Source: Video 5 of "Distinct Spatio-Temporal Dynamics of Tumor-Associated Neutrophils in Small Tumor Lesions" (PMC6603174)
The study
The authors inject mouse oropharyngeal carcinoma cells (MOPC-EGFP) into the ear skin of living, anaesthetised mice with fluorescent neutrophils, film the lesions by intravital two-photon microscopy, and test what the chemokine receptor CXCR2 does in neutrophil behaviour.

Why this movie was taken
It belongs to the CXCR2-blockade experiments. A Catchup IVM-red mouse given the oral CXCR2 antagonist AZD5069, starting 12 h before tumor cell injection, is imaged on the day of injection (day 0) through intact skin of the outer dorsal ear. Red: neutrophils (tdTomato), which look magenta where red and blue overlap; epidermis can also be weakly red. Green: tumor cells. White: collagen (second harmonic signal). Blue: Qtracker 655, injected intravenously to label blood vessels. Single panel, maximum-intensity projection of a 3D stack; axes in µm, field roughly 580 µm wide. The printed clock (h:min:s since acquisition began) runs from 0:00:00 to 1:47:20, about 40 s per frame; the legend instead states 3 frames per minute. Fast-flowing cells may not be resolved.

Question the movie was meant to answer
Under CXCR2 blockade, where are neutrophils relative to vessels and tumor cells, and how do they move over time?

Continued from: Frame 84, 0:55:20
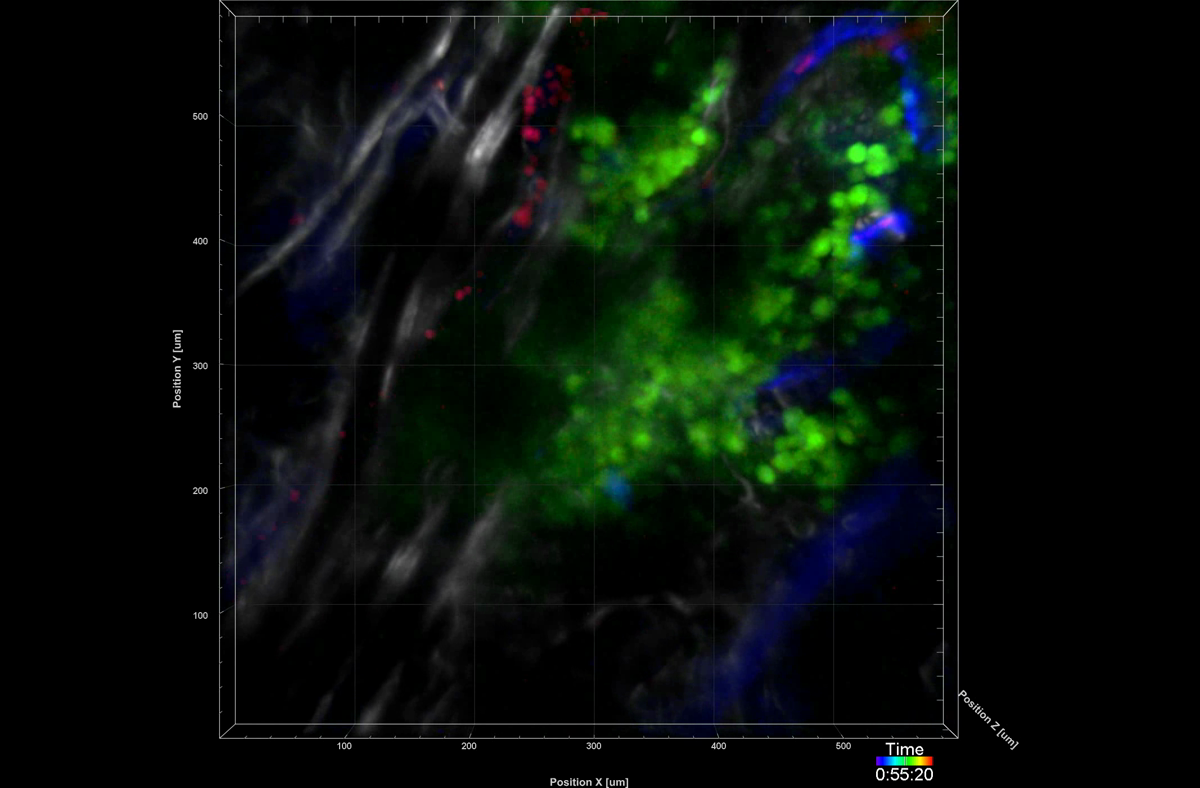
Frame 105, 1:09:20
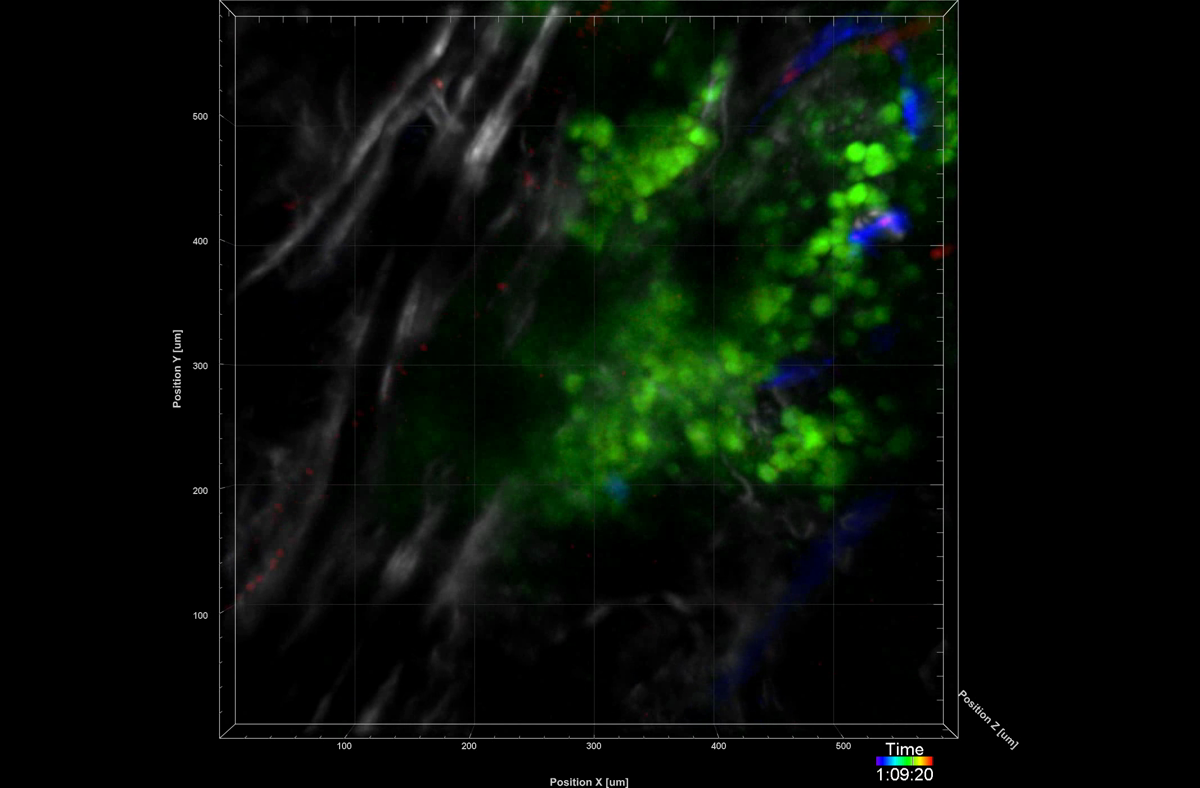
Neutrophil traffic surges and ebbs through the venule under CXCR2 blockade without building a lasting adherent population. The packed stretch breaks up by 0:57:20 and few cells remain at 1:00:00. A string then traces roughly 500 µm of the vessel at 1:02:40, a clump sits midway at 1:06:40, and by 1:09:20 only scattered cells are left. The earlier build-up was therefore a passing wave, probably of rolling cells whose number or speed varies with blood flow, rather than accumulating adhesion.

On the curved vessel bordering the tumor, the remaining neutrophil crawls about 15-20 µm further by 0:58:40, then halts. Another neutrophil enters from outside the field near scattered tumor cells at 1:02:40 and moves steadily at about 12 µm/min with changing shape. It reaches some 25 µm inward by 1:05:20, then turns and has come back out about 35 µm on a different path by 1:09:20. No Qtracker surrounds it and its path bends away from any marked vessel, so it is the best candidate yet for a cell crawling in tissue, though tracer loss may hide a vessel.

The wide vessel and venule have already lost nearly all Qtracker, and the vessel on the far side of the tumor is still fading, while small segments retain it; this supports clearance. Tumor clumps remain unchanged, with no neutrophils settling in them.

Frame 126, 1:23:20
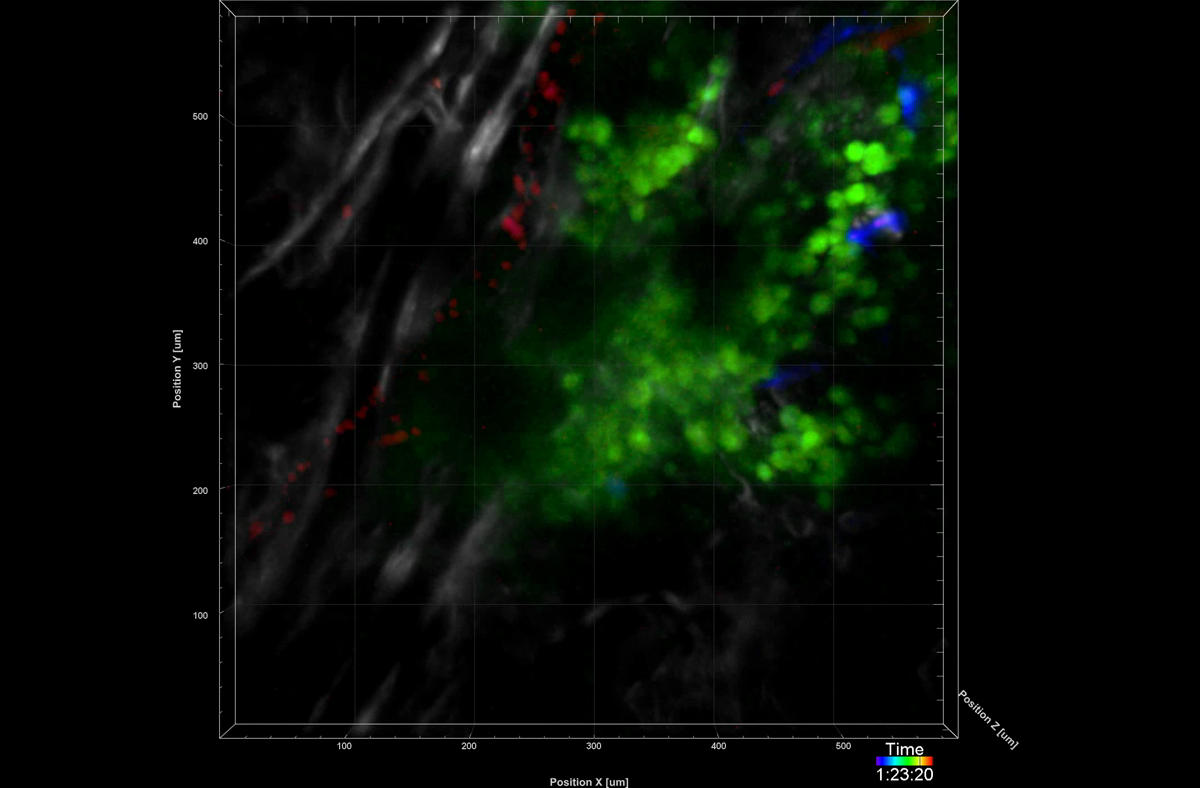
Neutrophils surge twice through the venule under CXCR2 blockade, and the second wave lasts longer than the previous ones. A dense string marks most of the vessel at 1:13:20 and is gone by 1:16:40, when few cells remain. From about 1:18:00 to 1:23:20 the venule is mostly well populated, but the pattern differs at each look, so this still suggests turnover of rolling or slowed cells. At the stretch closest to the tumor, a large clump present at 1:12:00 has gone by 1:14:00, and another sits there from 1:22:00. Local vessel shape or endothelial activation may transiently slow cells here.

On the curved vessel, the resident neutrophil moves about 25 µm toward the arch's apex by 1:14:40, pauses, then turns back after 1:19:20 and covers about 40 µm by 1:23:20, roughly 10 µm/min. Reversal favours active crawling over passive drag.

A neutrophil among the collagen bundles, probably a single cell, advances about 40 µm, then stops by 1:18:40. It could be interstitial, but Qtracker has nearly vanished from the large vessels, so an unmarked vessel remains possible. The cell that had entered near scattered tumor cells leaves the field by about 1:12:40. None settles in the tumor clumps.

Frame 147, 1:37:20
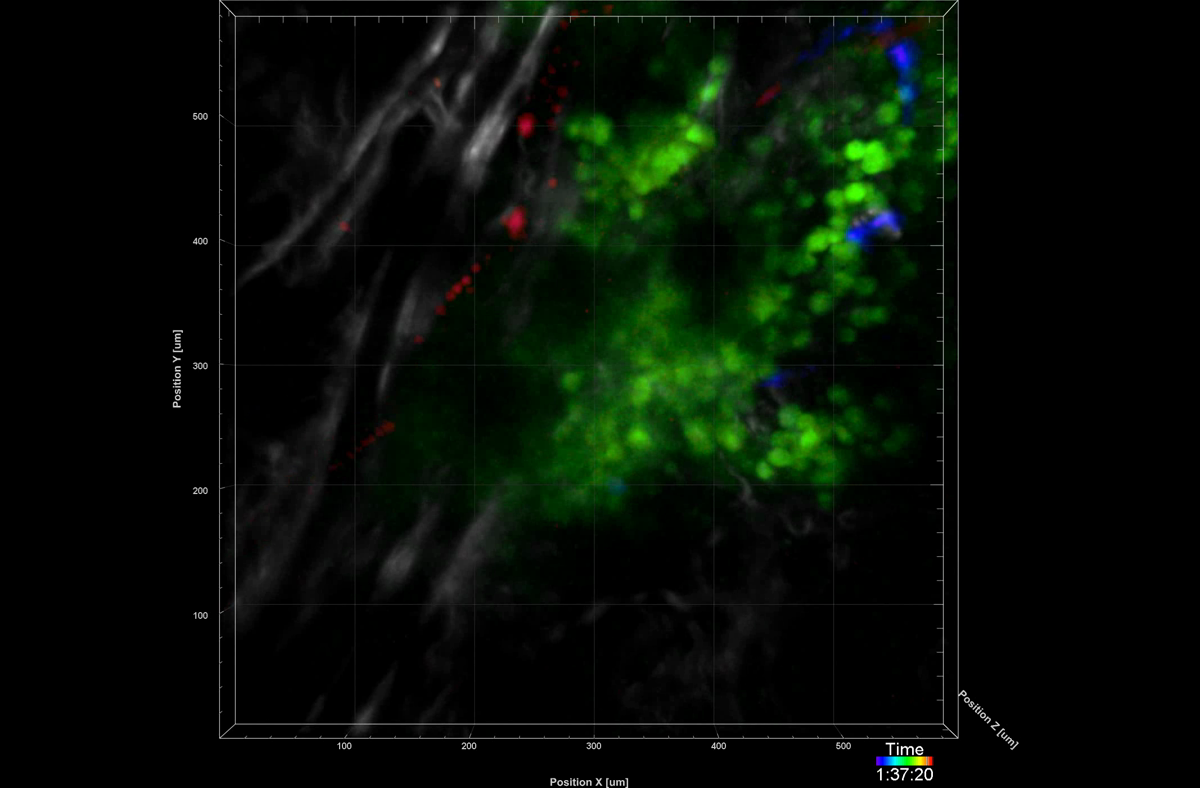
A small group of neutrophils now appears to hold onto the venule wall at the stretch closest to the tumor, despite CXCR2 blockade. The clump is present in every frame from 1:22:00 to 1:37:20, even at 1:30:40, when few neutrophils remain elsewhere in the venule. It changes outline and ends more compact, so members may still exchange. It is the first lasting group; earlier only a single venule neutrophil held on for many minutes. A locally activated endothelium probably holds these cells through integrins engaged by other signals.

Around them, traffic still surges and ebbs: the segment above the clump empties by 1:30:40, refills by 1:34:40 and thins again, while evenly spaced dots reappear below, as expected of rolling cells. A second large neutrophil body stands apart at 1:37:20, too recent to call arrested.

On the curved vessel, the resident neutrophil makes a long round trip. It crawls about 60 µm further from the apex by 1:30:40, pauses where it looks dim, then reverses and returns about 50 µm by 1:37:20, elongating as it speeds up to some 15 µm/min. Such patrolling shows that crawling machinery still works, with no sign that the cell finds an exit. The neutrophil among the collagen bundles ends only about 10 µm from where it began. None enters the unchanged tumor clumps, and no exit is visible.

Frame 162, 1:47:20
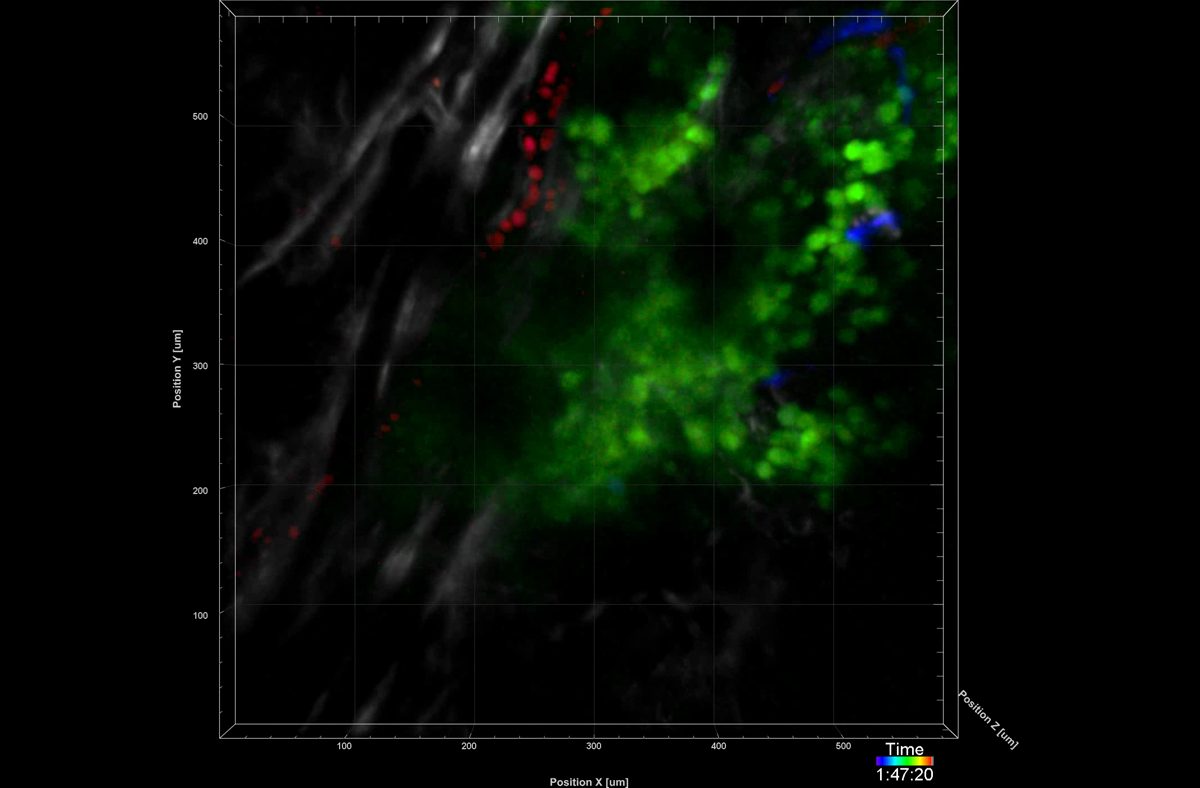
Two neutrophils keep hold of the venule stretch nearest the tumor while others pass, showing that lasting wall contact can form despite CXCR2 blockade. The clump draws out into this pair from 1:40:40 and they are clearly separate by 1:42:00. One leaves by 1:46:00, while the other has barely shifted at 1:46:40, so firm adhesion is limited to very few cells. The large body upstream or downstream stays within about 15 µm, then is gone by 1:42:00, a stop of roughly five minutes.

Traffic then ebbs before a new wave at 1:47:20, when rounded cells form two roughly parallel files over some 150 µm. They may be rolling along opposite walls, though neighbouring vessels or repeat imaging could contribute. A cell still occupies the held position, but among new arrivals its identity is uncertain.

On the curved vessel, the same neutrophil continues about 40 µm toward the apex by 1:44:40, then turns back and covers some 30-35 µm by 1:47:20, again favouring active crawling. The neutrophil among the collagen bundles also reverses: it moves about 25 µm by 1:40:40, then about 40 µm back along the bundle by the end.

None settles in the tumor clumps and no exit is visible. That fits recruitment limited after vessel contact, but without a control in this movie it cannot be credited to CXCR2 blockade.

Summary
In injured skin, neutrophils generally slow on venule walls, arrest, crawl, exit and migrate toward damage; CXCR2 signals can support several of these steps. Here, with CXCR2 blocked, the early steps persist. Neutrophils line one vessel, probably a venule, from 0:00:00, while the wide vessel beside it carries almost none, or flows too fast to show them. Most of the venule's pattern changes between 40 s frames, as expected of rolling or passing cells. Traffic comes in surges, often lasting only one or two frames, with peaks at 1:02:40, 1:13:20 and 1:47:20, a longer busy spell from about 1:18:00 to 1:27:00, and lulls such as 1:00:00, 1:09:20 and 1:16:40. Lasting wall contact is rare: one mid-venule neutrophil holds from about 0:14:40 to 0:29:20, and a clump holds from 1:22:00, resolving into two cells of which one stays until at least 1:46:40. Along the curved vessel bordering the tumor, neutrophils arrest, crawl at roughly 10-16 µm/min and reverse; one resident cell sits still for about 50 minutes, then makes a round trip of about 100 µm each way. The rounded tumor cells remain largely in place and almost free of neutrophils; changes in their visibility mostly reflect focus. Qtracker is nearly gone from the wide vessel and venule by about 0:55:00.

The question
Partly answered. Under blockade, most neutrophils lie along vessels, chiefly the venule, and none visibly settles in the tumor clumps (0:00:00, 0:24:00, 0:41:20, 1:09:20, 1:47:20). They move in two ways: rapid turnover along the venule, and slow, stop-and-go crawling or arrest, mainly on smaller vessels (0:16:40-0:44:40, 1:10:00-1:47:20). No exit is visible. A few cells may be in tissue, including one among collagen bundles and one that crawls in and out of the field near scattered tumor cells (1:02:40-1:12:00). Location becomes less certain once Qtracker fades, and the flat projection never proves that a cell is inside a vessel. Rolling is inferred, because single cells cannot be tracked between frames.

This movie has no control, but a companion day 0 movie with no stated treatment, filmed from 45 min after injection, looks very different: detected neutrophils rise from about 40 to 150 in 68 minutes, and many spread through the tissue and among tumor cells. That makes early timing alone a weaker explanation, although lesion, field and delay differ. In a companion day 6 lesion under AZD5069, neutrophils do lie in the tumor, so entry is not permanently excluded. Fewer blood neutrophils are another possible cause: another CXCR2 antagonist lowered circulating counts by about 65% in mice (PMC12727938).

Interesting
First, venule traffic surges and ebbs, ending with two dense files at 1:47:20. Flow, endothelial activation or release of marrow neutrophils could vary. The variation is clear, its cause is not, and scanning may count cells twice. Line scans of velocity, with serial blood counts, would test this.

Second, a vessel arch beyond the curved vessel fills with Qtracker within 80 s (0:16:00-0:16:40) while tumor signal stays steady, and a neutrophil appears on the curved vessel in the same step. Small segments then keep tracer after the large vessels lose it. Reopening of a stalled loop, followed by sluggish flow, leakage or uptake by wall cells, could explain this. The filling is clear, its cause is not. A second tracer given late, plus platelet and macrophage labels, would separate these.

Third, the resident neutrophil on the curved vessel reverses at about 1:19:20, 1:31:00 and 1:44:40, and can be followed frame by frame as one cell. It may be searching for an exit site without a directional cue. In inflamed muscle, blocking CXCL2 left crawling intact but nearly abolished crossing of the endothelium, whereas blocking CXCL1 impaired adhesion and crawling (PMC6303217), so crawling under CXCR2 blockade suggests other signals or incomplete blockade. I am confident it crawls, less sure why. An endothelial label, Mac-1 or LFA-1 blockade and vehicle-treated controls would test this.

